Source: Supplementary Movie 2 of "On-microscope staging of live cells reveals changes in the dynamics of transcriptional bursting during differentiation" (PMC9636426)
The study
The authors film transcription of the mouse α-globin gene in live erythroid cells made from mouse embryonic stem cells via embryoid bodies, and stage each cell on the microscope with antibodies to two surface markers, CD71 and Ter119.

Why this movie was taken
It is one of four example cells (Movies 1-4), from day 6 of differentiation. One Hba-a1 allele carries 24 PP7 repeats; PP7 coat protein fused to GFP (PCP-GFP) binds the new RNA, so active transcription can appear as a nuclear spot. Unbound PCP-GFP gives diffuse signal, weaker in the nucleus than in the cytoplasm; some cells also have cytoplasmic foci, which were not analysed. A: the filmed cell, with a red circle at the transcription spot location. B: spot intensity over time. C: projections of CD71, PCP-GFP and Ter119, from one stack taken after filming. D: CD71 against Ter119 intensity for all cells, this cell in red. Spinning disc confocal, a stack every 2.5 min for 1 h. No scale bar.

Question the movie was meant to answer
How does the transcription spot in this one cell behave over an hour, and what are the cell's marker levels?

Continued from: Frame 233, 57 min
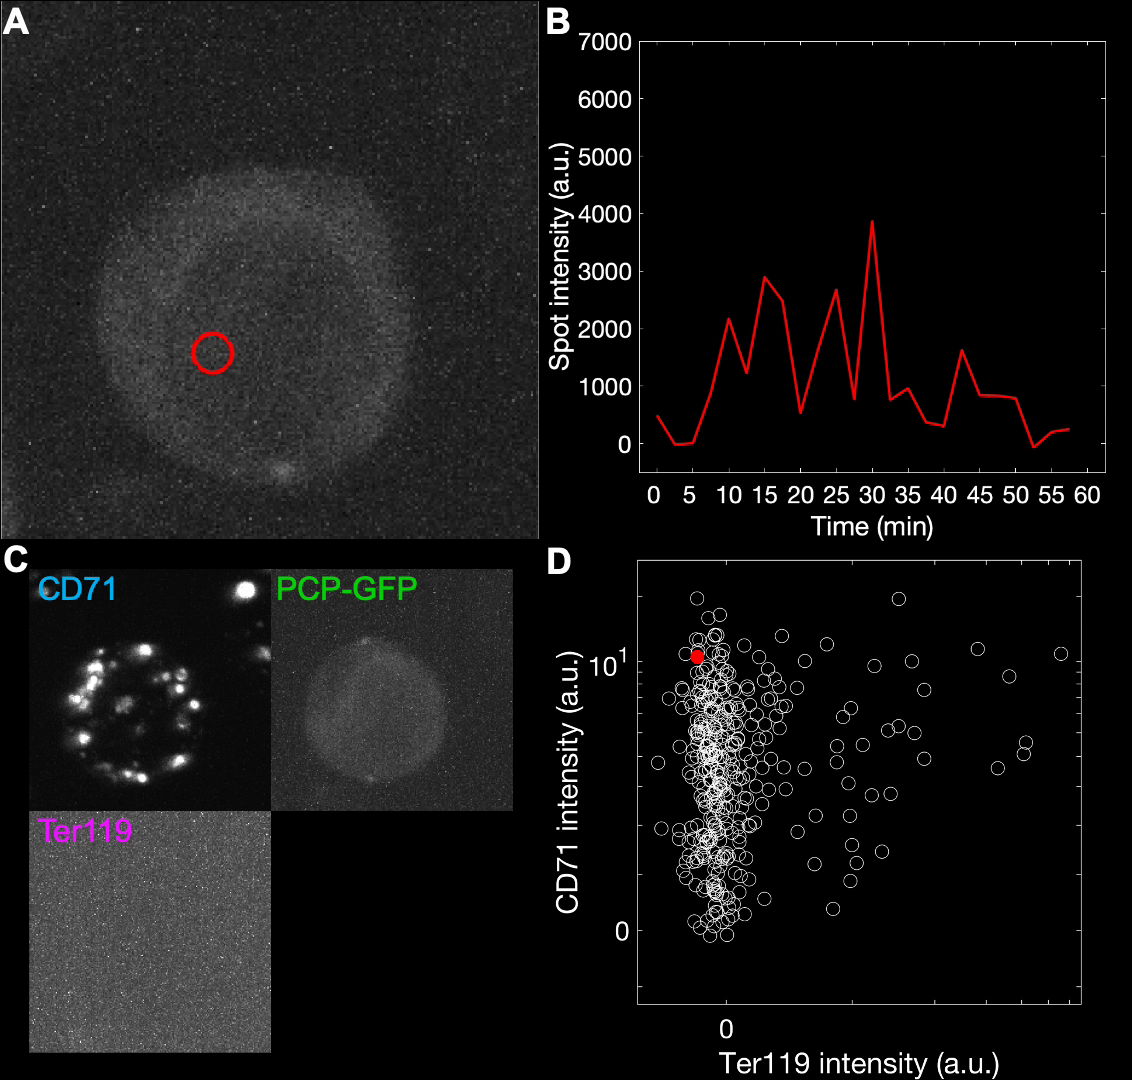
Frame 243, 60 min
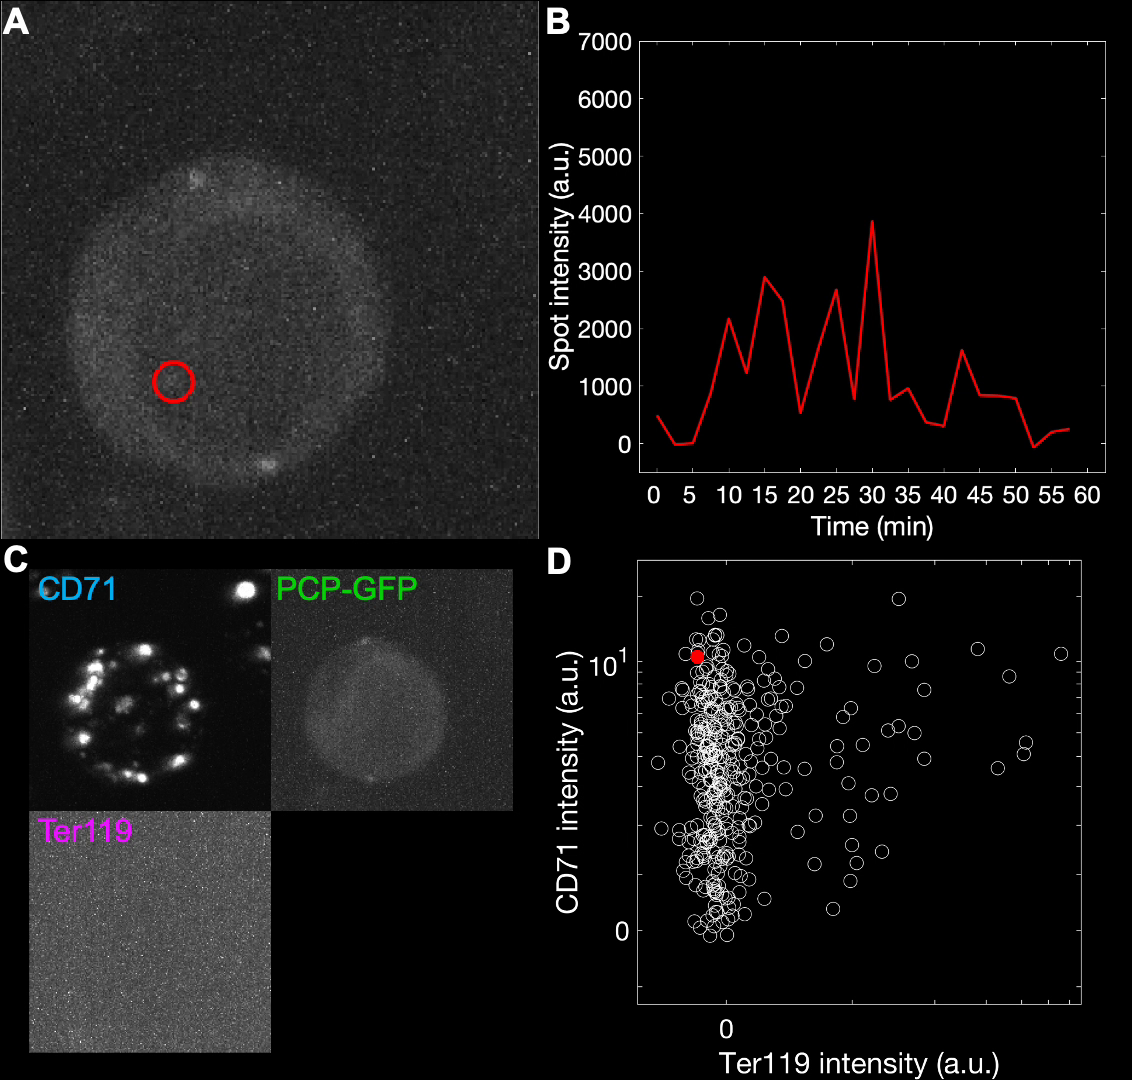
The allele may be stirring again as filming ends, but only barely. A very faint concentration of PCP-GFP now lies in the circled site, on the side of the nucleus where the gene has been all along, and it slightly exceeds any other point in the nuclear haze; nothing comparable was there at 52–57 min. The trace gains no 60 min value, so this rests on the image alone and could still be chance. At most a few nascent RNAs would explain it.

Over the hour, the locus fired in pulses peaking near 10, 15, 25, 30 and 42 min, with silence at 2–5 and 52–57 min. The promoter probably switches between a permissive period, when polymerases load in clusters, and a longer pause. Because this CD71-high, Ter119-negative cell did both within an hour, one silent snapshot need not mean an inactive gene.

A rim focus is again visible opposite the persistent one, roughly matching the pair in the post-filming stack. This favours the missing focus having temporarily left view, though a new one could have formed.

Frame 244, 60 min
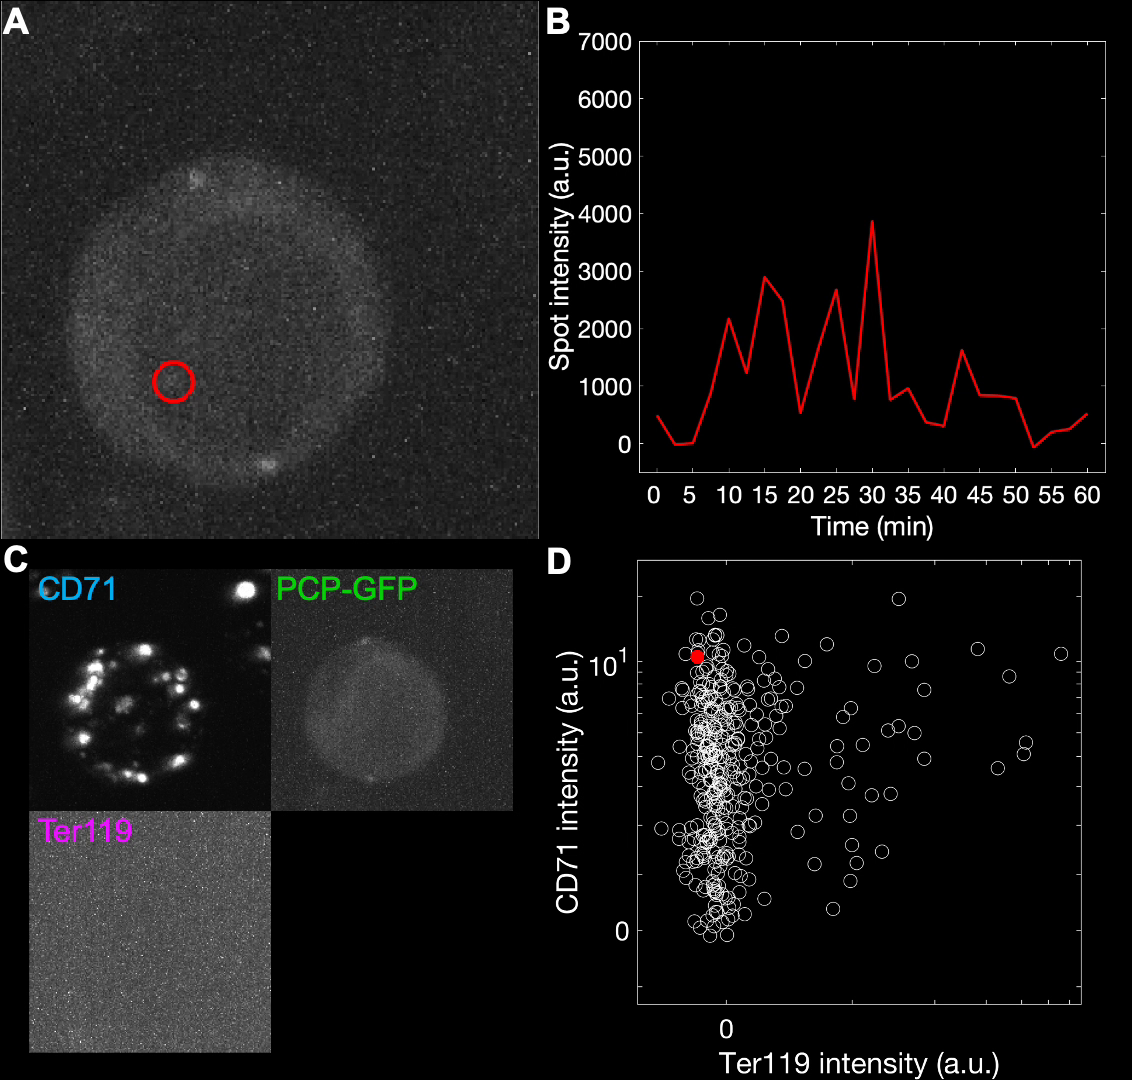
The allele ends the hour probably holding a few nascent RNAs again. The cell image is the same 60 min stack as before, so nothing has moved; only the trace is new, and it rises from about 250 to just over 500. The value agrees with the faint PCP-GFP concentration at the gene's side of the nucleus and is close to the weak first reading, when a similar speck was present.

This could be the start of another pulse, or an isolated initiation like those suspected at 37–40 min. The speck is the weakest of those that stand above the nuclear haze, so background is not fully excluded, and filming stops before a further stack could decide.

The signal is far below the pulse peaks of 1600–3900, so the overall picture holds: clustered pulses, separated by brief lulls and longer quiet spells, in one CD71-high, Ter119-negative precursor.

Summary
In this erythroid precursor, PCP-GFP binds PP7 hairpins in new Hba-a1 RNA, so the nuclear spot reports how much unreleased RNA sits at one tagged allele. It grows when polymerases load faster than RNAs leave and fades when loading slows. The allele held a weak spot at 0 min, was at baseline at 2–5 min, then became active at 7 min. Until about 30 min it fired in repeated pulses, peaking near 10, 15, 25 and 30 min, the last and strongest at about 3900. Several peaks lost 70–80% of their signal within one 2.5 min step. In a β-globin reporter, RNAs stay on average about 116 s after reaching the 3' end (PMC4210818), which would clear about 73% in that time, so these falls fit an almost complete halt in loading. Activity then fell to 300–400 at 37–40 min, returned as a smaller pulse at 42 min, and held near 800 from 45 to 50 min. The allele was at baseline from 52 to 57 min, and a faint spot with a value of about 500 at 60 min suggests a few new RNAs. Diffuse PCP-GFP stayed within about 10% of its starting brightness, so loss of reporter does not explain the lows. The gene stayed on one side of the nucleus but shifted outward, from about a fifth to nearly half of the cell radius from the cell centre; nuclear repositioning, rotation or chromatin motion could each contribute.

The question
The movie answers the question clearly for strong transcription and partly for weak activity. The spot switches on and off repeatedly: it is absent at 2–5 min, distinct at 12 min, brightest at 30 min, dim at 47 min, absent at 52–57 min and barely visible at 60 min, with the trace giving the values between. The weak readings of 300–500 at 0, 37–40 and 60 min come with a speck that exceeds the rest of the nuclear haze, so they are probably a few transcripts; the 200–250 at 55–57 min do not. How many transcripts this means is unknown, and 2.5 min sampling may miss short pulses or true peaks. The marker panels, identical in every frame, show high CD71 (about 10, near the top of the population) and Ter119 near zero, consistent with an early erythroid stage. Ter119 staining is clear in another example cell, so its absence here is a real negative. One cell cannot link bursting to stage.

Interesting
1. The allele shows brief dips within its active period (12, 20 and 27 min) and longer lows (37–40 and 52–57 min). This could mean a promoter with more than two states, in which polymerases load in convoys during a permissive phase. The HIV-1 and POLR2A promoters behave this way, with POLR2A active for about 30 min, making several convoys, then inactive for about 20 min (PMC4974459). Confidence is low to moderate here, since random initiation may also produce clusters. Faster imaging of many cells, with model comparison, would test it.

2. The signal stayed near 800 for three readings (45–50 min), then vanished in one step. Sparse, steady initiation could explain this, as could a few slowly released RNAs. Confidence is low. Blocking initiation with triptolide while imaging every few seconds would measure how long RNAs stay, and single-molecule RNA FISH would calibrate transcript number.

3. CD71 lies in bright puncta around the cell instead of a smooth membrane layer. The other three example cells show the same, while Ter119 in the one clearly positive cell also forms a more continuous rim, so the puncta are not just how this cell's surface looks. They could be endosomes carrying receptor and transferrin, or receptors clustered by the antibody. I am confident of the pattern, not its cause. Labelled transferrin, staining at 4 °C, or a monovalent Fab fragment would distinguish them.

